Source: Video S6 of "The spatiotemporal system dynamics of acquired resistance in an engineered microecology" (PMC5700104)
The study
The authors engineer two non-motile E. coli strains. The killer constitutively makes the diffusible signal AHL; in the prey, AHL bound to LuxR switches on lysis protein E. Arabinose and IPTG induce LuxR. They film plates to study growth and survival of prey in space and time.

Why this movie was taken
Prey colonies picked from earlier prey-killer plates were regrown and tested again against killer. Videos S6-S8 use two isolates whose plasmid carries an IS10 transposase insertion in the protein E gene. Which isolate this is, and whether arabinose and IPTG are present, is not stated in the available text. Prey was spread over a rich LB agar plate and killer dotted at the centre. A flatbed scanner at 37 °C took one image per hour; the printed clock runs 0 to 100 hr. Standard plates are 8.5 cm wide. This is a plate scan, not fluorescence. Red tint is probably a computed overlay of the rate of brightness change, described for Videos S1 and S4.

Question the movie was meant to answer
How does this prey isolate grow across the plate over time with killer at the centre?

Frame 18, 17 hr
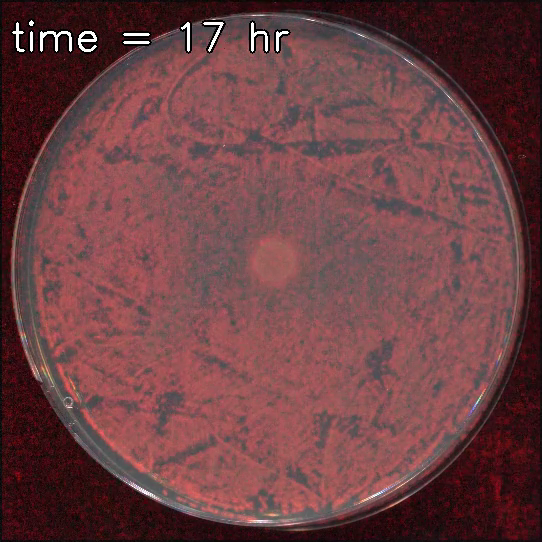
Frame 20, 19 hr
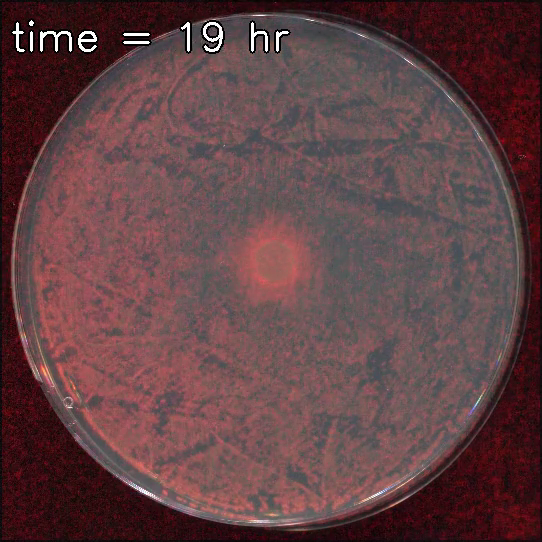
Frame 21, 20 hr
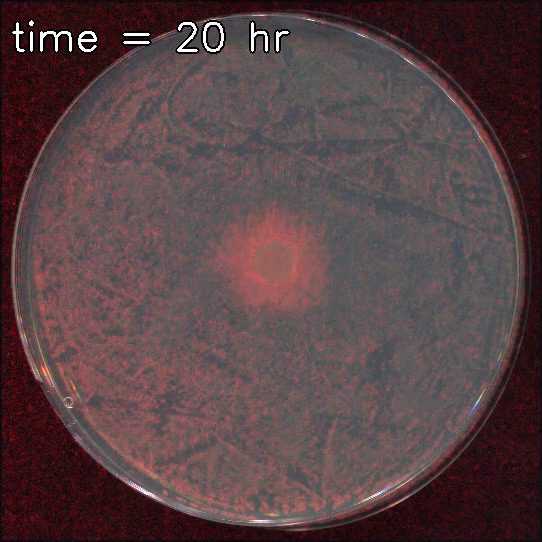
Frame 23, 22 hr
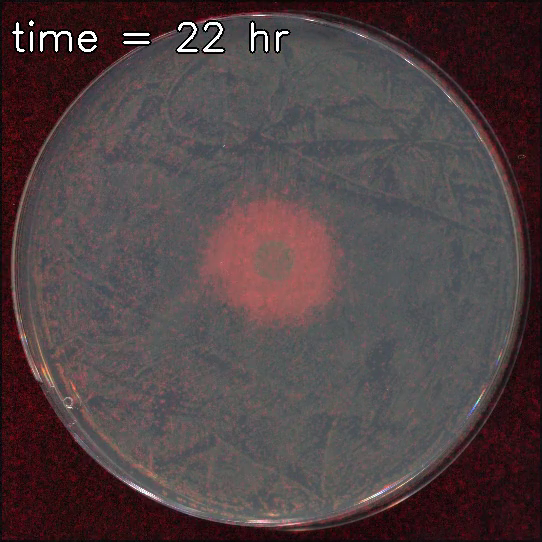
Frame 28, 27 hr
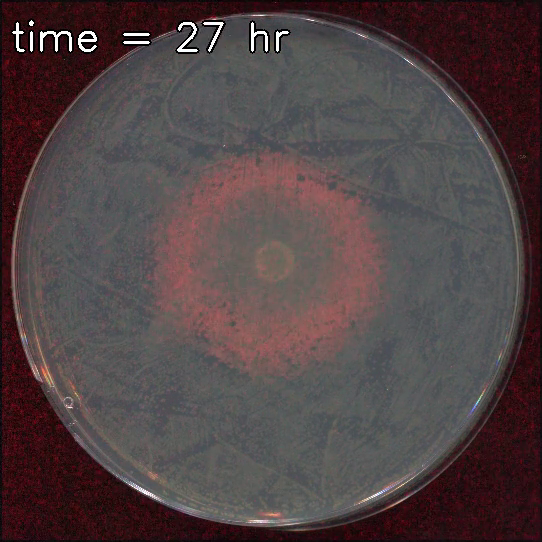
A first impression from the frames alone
A killer-centred wave of brightening crosses a lawn that had already slowed, at a steady to slightly rising speed. Frames show: as the main growth phase fades, a band beside the killer starts to brighten (17 hr), becomes a disc (19-25 hr), then a ring (27-38 hr), and reaches the margin by about 40-42 hr. The front lies about 7 mm beyond the spot at 22 hr, 15 mm at 27 hr, 20 mm at 30 hr and 25 mm at 33 hr, so it goes from a little over 1 mm/hr to about 1.8 mm/hr. Established knowledge: a fixed threshold of a molecule diffusing from a constant source slows with distance, and non-motile cells cannot migrate this fast. Inference: either the source keeps strengthening, prey grows more sensitive with age, prey relays the trigger (a metabolite, pH, ammonia or an AHL-dependent product), or the wave is a sequence of local timers set by distance from the killer. The background predicts only lysis or no lysis, not a travelling gain.

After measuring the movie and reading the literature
Growth-like wave crosses a lysis-resistant lawn
In both (2 of 2) plates of lysis-resistant E. coli without inducers, a ring of renewed brightening starts at the killer spot and crosses the lawn in about a day without slowing down, although the paper lists these plates as having no wave; its cause is untested.

What is missing comes first. No resistant isolate was filmed without killer, and nothing reports pH, metabolites or cell number. Cause and mechanism below are inference.

Video S6 shows the lysis-resistant isolate PreyR1 with killer at the centre and no inducers (Table S1). The lawn grows from about 8 to 17 h and slows. Then a second gain starts at the killer border and moves outward. Because the red tint shows absolute change, I checked its sign in green: the band gains 2.9-3.9 levels per 4 h against 0.5-1.2 elsewhere. The observation is confirmed.

The leading edge goes from 6.8 mm at 17.2 h to 30.8 mm at 33.4 h, 1.53 mm/h on average. S7, with the other resistant isolate, gives 1.42 mm/h. In both plates a straight line fits better than simple diffusion with the same number of parameters (0.70 against 1.50 h; 0.39 against 1.22 h). So the front does not slow in 2 of 2 plates. Acceleration is weaker: both leading edges speed up, but the S7 peak does not, and S6 has brightness flicker and late haze.

The comparison plates limit the claim. S8, the S7 isolate with arabinose and IPTG, has no wave, but that is one plate in which several things change. Wild-type prey alone (S5) has no early wave. S10, a sensitive isolate, brightens almost everywhere at once. Wild-type prey with killer (S4) has a faint halo near the killer at 19 h, then a ring that darkens in the raw panel. Thus 2 of 4 killer plates without inducers carry the travelling gain, both with resistant prey, and its sign is opposite to S4's 'ring of death'. The paper reports no apparent effect of killer on these isolates and lists no wave. I agree that there is no kill wave, but the movies do show a wave.

Renewed growth is the simplest reading: bare streaks stay dark and the thinnest lawn gains least. Against it, the thickest lawn also gains less than the middle, and blue falls, so colour or texture may change too. AHL through LuxR is unlikely, given S8. A metabolic relay, perhaps recovery from acid arrest as known in liquid (PMC12607569), fits the speed, but arrival is not earlier in denser lawn, and timers set by distance from the spot remain open.

The deciding plates are a resistant isolate without killer, a dense spot of prey itself, pH dye, arabinose and IPTG separately, and removal of the spot at 20 h.

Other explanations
1. Local timers or falling sensitivity threshold, phase set by a gradient from the spot (~25%). FOR: gives any apparent speed; S10's nearly plate-wide second rise shows the lawn can do this without a front. AGAINST: arrival shows almost no dependence on local density. Not excluded.
2. A substance from a killer source that keeps strengthening, no relay (~20%). FOR: an exponentially growing source gives a near-linear front. AGAINST: S6 spot brightness is nearly flat after 24 h (100.0 at 24 h, 101.3 at 40 h) while the front continues; S8's spot keeps brightening (101.6 to 110.6) with no wave. Brightness is not output, so not excluded.
3. AHL through LuxR (~5%). AGAINST: no wave in the plate whose inducers raise LuxR (1 of 1), and protein E is disrupted. Another AHL route is not excluded.
4. The paper's kill wave (~3%). AGAINST: S4's raw ring darkens by 2.6-3.9 green levels per 4 h at 42-55 h; S6 and S7 brighten.
5. Display or optical artefact with no change in the lawn (~2%). AGAINST: seen in green, centred, in 2 plates, absent in S8. A colour or texture change with little growth is separate and remains open: phase two is +6.3, +5.9, -1.9 in red, green, blue against +20.1, +12.8, +7.9 in phase one (S6).

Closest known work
Nearest: PMC5700104 (source, opened): fast waves from the killer across wild-type lawns of the same system. Differs: in S4 that wave darkens and comes later (about 41-70 h), and the paper says none occurs in the resistant isolates. Left as new: a brightening wave in the two lysis-disrupted isolates.
PMC12607569 (opened in passages): E. coli in acid LB grows, stops, then resumes in a density-dependent way as it deacidifies the medium; tolerant cells rescue sensitive ones. Differs: liquid, imposed low pH, no wave. Left as new: the travelling front.
PMC8579308 (opened in passages): metabolic transition at 24-32 h and alanine cross-feeding in E. coli colonies, over tens of microns.
PMC4183559 (opened in passages): acetate supports late growth of mutants in ageing colonies; no wave.
Nine searches found no report of a centimetre-scale second-growth front in a non-motile E. coli lawn; they cover only openly licensed titles and abstracts.

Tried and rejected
Time of peak green slope: locked to hourly plate-wide flicker and failed beyond r 32 mm. Half-rise of green: faster (S6 2.2, S7 1.83 mm/h) because creep shifts it early at large radii; replaced by the sector-wise overlay leading edge. First S6 overlay fit included r >31 mm, where leftover first-phase growth won the peak; it was discarded. Acceleration as a general claim: rejected, since the S7 peak measure shows none. Half-rise on S8 gives no steady radial order (about 28-32 h everywhere), so the measure does not create a front by itself. 'Denser lawn gains more': withdrawn, the relation is hump-shaped and the correlations are -0.15 (S6) and 0.12 (S7). Not run: S12, S13 and S16 (five-movie limit), S9; no replicate of S6, S7 or S8 is in the movie list.

